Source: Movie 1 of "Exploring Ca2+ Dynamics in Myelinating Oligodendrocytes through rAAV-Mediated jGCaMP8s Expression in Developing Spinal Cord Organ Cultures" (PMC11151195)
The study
The authors build a viral vector (AAV with the Olig001 capsid) that carries the calcium sensor jGCaMP8s under the myelin basic protein promoter, and use it to film calcium in oligodendrocytes, in rat primary cultures and in mouse spinal cord slices.

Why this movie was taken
It belongs to the test of the vector in primary oligodendrocyte cultures from newborn Wistar rats, without neurons. Cells were infected at day 4 in vitro and filmed at day 8, perfused at room temperature in standard saline; no drug is mentioned. Single grey channel, one panel: jGCaMP8s fluorescence, brighter when calcium rises. Widefield microscope, 40x objective, 4 x 4 binning; the paper gives the field as 680 x 680 µm. Exposure was 0.5 to 2 s; the frame interval of this movie is not stated and no clock or scale bar is printed. The caption is shared with Movie 2 (same type of culture, dye Oregon Green BAPTA-1); file order and appearance suggest this is the jGCaMP8s one, but no label confirms it.

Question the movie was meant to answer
Does calcium signal change over time in these unstimulated cells, and if so where and how?

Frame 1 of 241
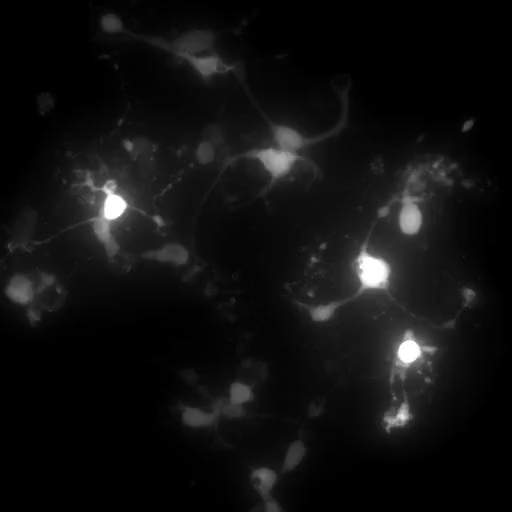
These are rat oligodendrocyte-lineage cells growing without neurons, and those that glow have taken up the virus and switched on the myelin basic protein promoter, which normally becomes active as precursors differentiate. The sensor fills the cytoplasm, so it reveals both somata and processes. The cells look unevenly mature: some are smooth, with one or two long processes, while others carry branched, ragged arbors and terminal swellings, probably the beginnings of the membrane that would wrap an axon.

In other work, oligodendrocyte calcium rises through release from the endoplasmic reticulum and entry through membrane channels, while pumps and mitochondria help clear it. Such signals have been linked to process growth and myelin sheath growth or retraction. With no axons and no drug, any transient here would have to come from the glia themselves, their neighbours or the bath.

At the start, three somata are intensely bright, most others are moderate or dim, and fine processes are faint. One frame cannot separate high calcium from high sensor expression, cell thickness or focus; the brightest somata also look saturated, which could hide further rises. Uneven resting calcium or poor health in the brightest, rounded cells is possible, but only changes within a cell over time will show activity.

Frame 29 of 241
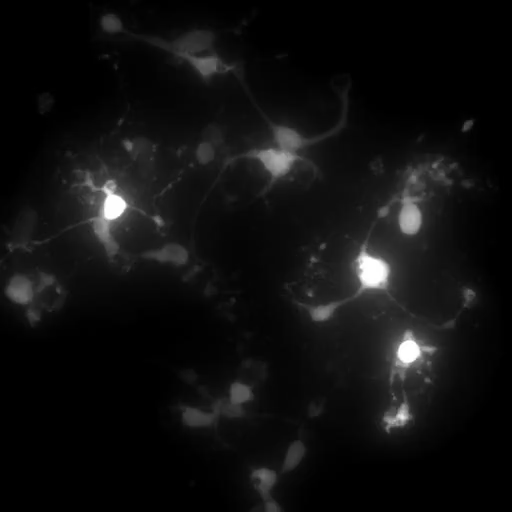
Most cells hold their calcium near its starting level over this stretch, but one small patch in the ragged arbor beside the oval soma at right probably flickers. It brightens by about a fifth between frames 5 and 20, slips back near frame 25 and is rising again now, while the oval soma beside it stays level. A fine arbor compartment that alternately admits and clears calcium would do this; at this size a slight shift of the branch would look similar.

Elsewhere each cell keeps its brightness rank. The paired somata in the upper middle dim by roughly 4-8%, more than the 2% loss across the field, so their calcium may be settling slightly, though uneven bleaching is possible.

The steady signal in most cells suggests that leak and entry are balanced by pumping into the endoplasmic reticulum and out across the plasma membrane. It also makes it less likely that the three brightest somata were simply caught at the peak of a brief spike, but their saturation could still hide changes. Their thinner, unsaturated processes are a better readout, and these stay steady too. The arbors neither extend nor retract visibly, and without a frame interval this period cannot be given a duration.

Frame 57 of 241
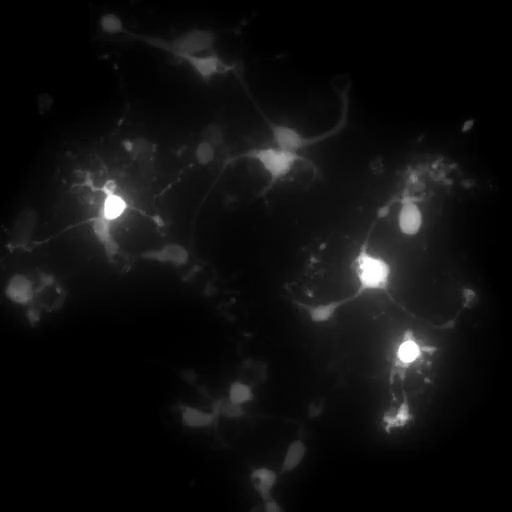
The flickering patch in the ragged arbor beside the oval soma at right probably now gives its full calcium transient, the clearest in this culture so far. It climbs to about 1.7 times its first level between frames 29 and 35, stays there until about frame 42, then decays slowly: about two thirds of the rise is left at frame 48 and well over a third is left now. The oval soma below it and the neighbouring bright cell show no matching rise, so the signal appears confined to the arbor rather than spreading through the cell.

A thin process can do this because little calcium is needed to raise its concentration, while local pumps and buffers limit spread to the soma. The fast rise and slower fall fit a brief burst of entry or release followed by gradual clearance. In neuron-free rat oligodendrocyte cultures, similar spontaneous local transients need external calcium and internal stores together [PMC7438061]; these frames cannot tell which source acts here. A fragment shifting in focus is also possible, although the patch rises and fades in place.

Elsewhere, the large cells hold steady or drift down slightly, with no coordinated wave and no visible arbor remodelling.

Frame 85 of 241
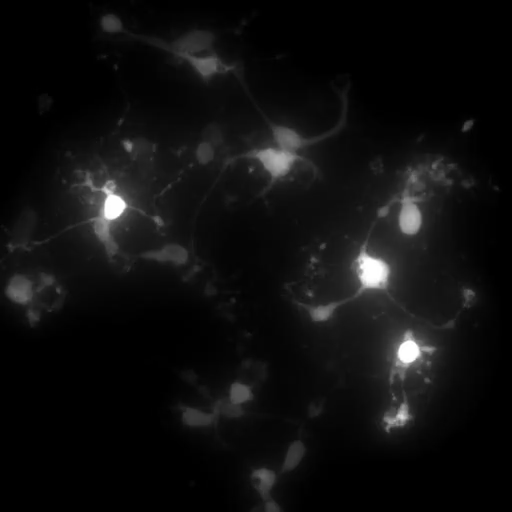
A tiny spot lights up beside the lower of the paired somata, in the gap between its two descending processes, and that soma brightens slightly with it. The spot is absent through about frame 69, more than doubles by frame 71-73 and is still bright now. The soma rises by about 4% between frames 66 and 74 and stays up, while its upper partner and most of the culture drift down.

The shared timing suggests that the spot is part of a fine, otherwise invisible branch of this cell, where entry or store release outpaces pumping and a weaker rise reaches the soma. The soma's larger volume would dilute the same calcium. A sensor-filled fragment carried in by the perfusion could also appear abruptly, but it would not explain the soma's rise.

Other compartments act independently. A small bright body above the left bright cell gains about a fifth between frames 58 and 75, and a fleck at the outer edge of the ragged arbor lights between frames 69 and 81. The earlier arbor patch rises briefly again near frame 67 and then continues to decay. No wave links these sites, and no arbor visibly grows or retracts.

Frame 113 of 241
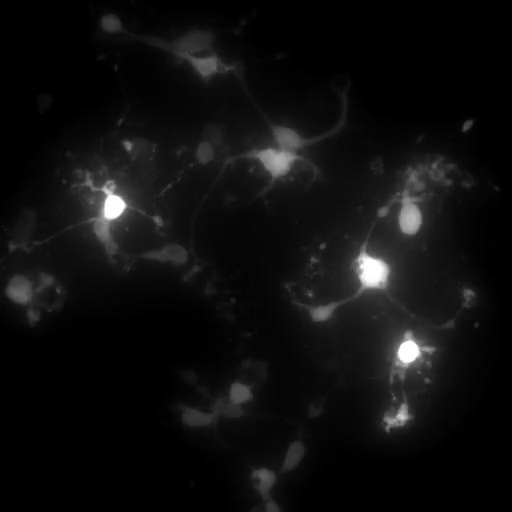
The tiny compartment beside the lower paired soma probably restores more than half of its calcium over this interval. Its spot holds until about frame 89, weakens by frame 94 and has lost nearly 60% of its rise by now, in the same place; the adjoining soma slips by only 1-2%. Neighbouring structures dim far less, so general sensor bleaching is a poor explanation. An abrupt rise with slow, incomplete decay fits a small branch in which pumps and buffers gradually overtake entry or store release, though a settled fragment bleaching or drifting out of focus could also fade.

Other small sites take their turn. A second tiny spot appears at frames 88-89 just beyond the end of the bright cell's right-hand process, without visible connection to it, and has barely dimmed; alone it could be a calcium rise or a particle. A point on the arbor beside the oval soma brightens by nearly half between frames 98 and 105 and stays up. The small body above the left bright cell peaks near frame 94, about 30% above its first level, and is now coming down.

The larger somata otherwise hold steady or drift down, with no coordinated wave or clear arbor growth.

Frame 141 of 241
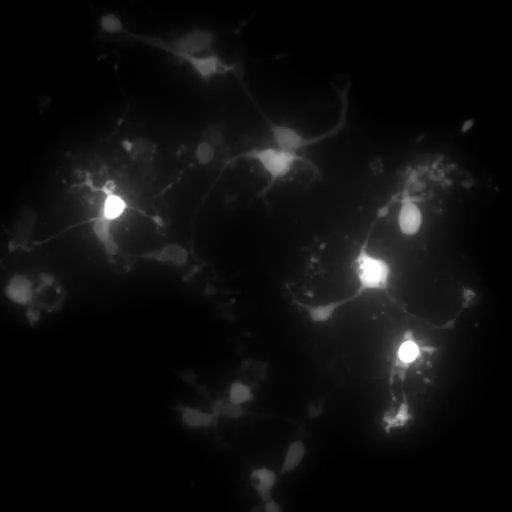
The ragged arbor beside the oval soma probably raises its calcium at several separate places, and the soma follows more slowly, the first signal here that involves a large part of a cell. From about frame 114 at least three arbor patches brighten, by roughly 30-60%, and peak between frames 121 and 127. They have lost much of that by now, while the oval soma has climbed by about 6% and is still rising. The neighbouring bright cell does not brighten, so a shared focus shift is unlikely. Calcium may spread inward from the arbor, or the soma may release its own more slowly; the movie cannot tell which.

A very fine branch between the bright cell's right-hand process and the rounded bright cell below it also probably raises its calcium. It shows between frames 122 and 127 as a small tuft on the process with a thin thread running toward the lower cell, and is fading now. A thread favours a sensor-filled process over drifting debris, though a filament moving into focus could look similar; its owner is unclear. Both nearby somata are saturated and cannot exclude spread.

The spot beyond that process's end has lost over half its rise in place, as a small compartment clearing calcium would, or a bleaching particle. Most other cells hold steady or drift down, without a wave.

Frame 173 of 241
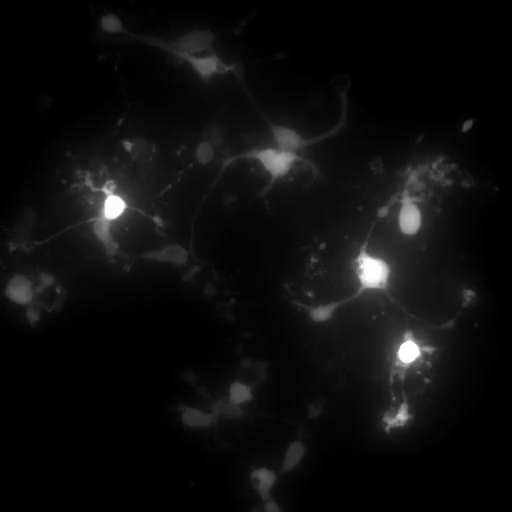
The lower paired soma's long, thin process, which curves down toward the dim cells at left, probably fires a brief calcium transient. The part nearest the soma brightens together between about frames 157 and 165, by about three quarters at its bend, and has already lost around half of that by now. Its soma does not brighten, so the rise stays in the process, where little calcium is enough to change the concentration. The far end rises only slightly, a few frames later. A focus change is unlikely, because neighbouring processes do not sharpen with it.

Just before, the upper paired soma probably has its own transient. It brightens by about 9% between frames 149 and 153, stays up until about frame 159 and drops back by frame 165, while its partner directly below does not rise. Its fall coincides with the process's rise, but one coincidence does not show signalling between the two cells. The oval soma's rise peaks near frame 145 and is mostly gone by frame 161, so it too recovers, much faster than bleaching would allow.

The fine branch between the two bright cells has returned to near invisibility, consistent with pumps clearing its calcium, though a filament leaving focus would also disappear. No wave crosses the culture and no arbor visibly grows.

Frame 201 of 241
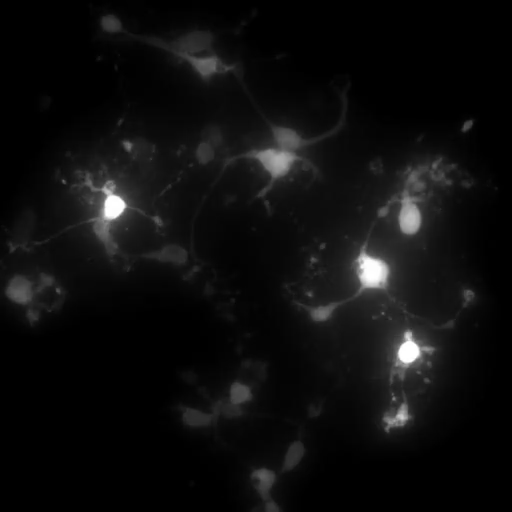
The lower paired soma's short descending process probably raises its calcium strongly, and its soma follows weakly. Shaft and tip start together near frame 186 and almost double by frame 197, while the soma gains about 5% from frame 181. Larger volume and local buffering would dilute the same calcium in the soma. The dimming bright cell at left makes a lamp change or general sharpening unlikely. The near part of the same cell's long curved process is back at its earlier level by about frame 181, completing its own rise and fall.

The fine branch between the two bright cells probably raises its calcium a second time. Between frames 198 and 201 a tuft of spots and a thread light up where the first event occurred. The short stub on the rounded lower cell brightens with them, by about half, suggesting that the branch belongs to that cell. Recurrence in place makes drifting debris unlikely; a filament re-entering focus remains possible.

Smaller sites join in. A spot beside the lower paired soma flares between frames 181 and 185 and half recovers by frame 192, a twig of the left bright cell's arbor nearly doubles from frame 177 and stays up, and a process below the rounded cell brightens from frame 192. The culture is busier than before, but the staggered onsets and unchanged cells between them argue against a wave.

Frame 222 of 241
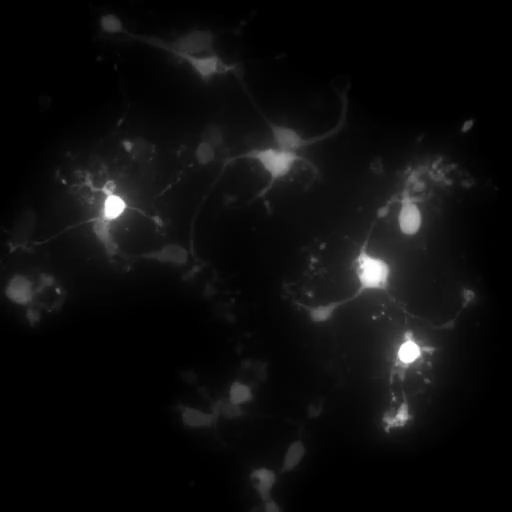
The lower paired soma's short descending process and the rounded cell's stub probably bring their calcium partly back down. The shaft loses about 40% of its rise between frames 205 and 209 and then stays there, and its tip drops less, while the adjoining soma remains near its raised level. The stub gives back over half of its rise, mostly within four frames. Pumps and buffers seem to overtake entry or store release, but neither recovery is complete, so some entry or release may continue.

The thread above the stub does not fade, and the tuft of tiny spots near the bright cell's right-hand process stays lit. Its outermost spot keeps brightening until about frame 217, long after the abrupt onset at frame 201. Spots and thread may clear calcium more slowly than the wider stub, or still be admitting it.

New sites brighten as these settle. The far end of the long curved process rises by about a third between frames 213 and 217, while its near part stays low, so one process can signal in separate stretches. A patch of the ragged arbor at right, a spot in the cell cluster at the left edge and a point in the sparse arbor left of the bright cell also rise. Most somata change little, without a wave or visible growth.

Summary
Rat oligodendrocyte-lineage cells, grown without neurons, change calcium locally in fine processes and small spots, and a few somata change weakly. No clock is shown, so times are frame numbers, good to about four frames.

An arbor patch near the oval soma flickers from frame 5, peaks at 35-42 and decays until about 100. A spot beside the lower paired soma lights at 70 and decays until about 180, and that soma rises 4% with it. Several patches of the ragged arbor peak at 121-127; the oval soma follows, peaking 8% up near 145. The upper paired soma rises 9% at 149-159. The long curved process fires at 161-165 and recovers by 181. A fine branch between two bright cells lights at 122-127, fades, and returns at 198-201. The lower paired soma's short process rises at 186-197 and recovers only partly, while its soma gains about 6%. New sites are still lighting at the end, especially in the sparse arbor left of the bright cell.

In similar neuron-free cultures, spontaneous local transients require external calcium and internal stores; they last seconds and spare the soma [PMC7438061]. The weak somatic rises here differ from that. Thin processes need little calcium to change concentration, which may explain why their signals are larger. No wave crosses the culture, and no arbor clearly grows or retracts.

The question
Largely yes. Calcium signal changes without stimulation, in many small sites at different times. The best evidence is the curved process that rises and falls while its soma stays level, the fine branch that lights twice in place, and the oval cell, whose arbor and then soma rise and recover. Changes confined to one cell while neighbours dim argue against lamp or focus shifts. Isolated spots are weaker, because particles could mimic them. Three somata are saturated and could hide rises. Slow dimming, about 16% across the field, may be bleaching. The unknown frame interval leaves rates and durations unmeasured.

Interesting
1. After frame 201 the stub on the rounded lower cell loses over half its rise, yet the thread above it stays lit and the outermost spot brightens until 217. Small compartments may clear calcium slowly, or belong to another cell. Confidence is moderate for the pattern, low for the cause. A calcium-insensitive membrane label and faster z-stacks would separate ownership, focus and clearance.

2. The oval cell's arbor patches peak about 20 frames before its soma. Calcium could travel inward, or the soma could respond slowly by itself. The order is fairly clear, the cause unknown. Faster imaging of one cell, then store depletion or removal of external calcium, would test it.

3. The dim, rounded cell at the upper left edge loses about 70% of its signal by frame 222, against roughly 5-40% in other unsaturated cells. It may be losing sensor through a leaky membrane, lowering calcium, bleaching or leaving focus. The fading is clear, the cause unknown. A viability dye, refocusing and a final ionophore challenge would distinguish these.

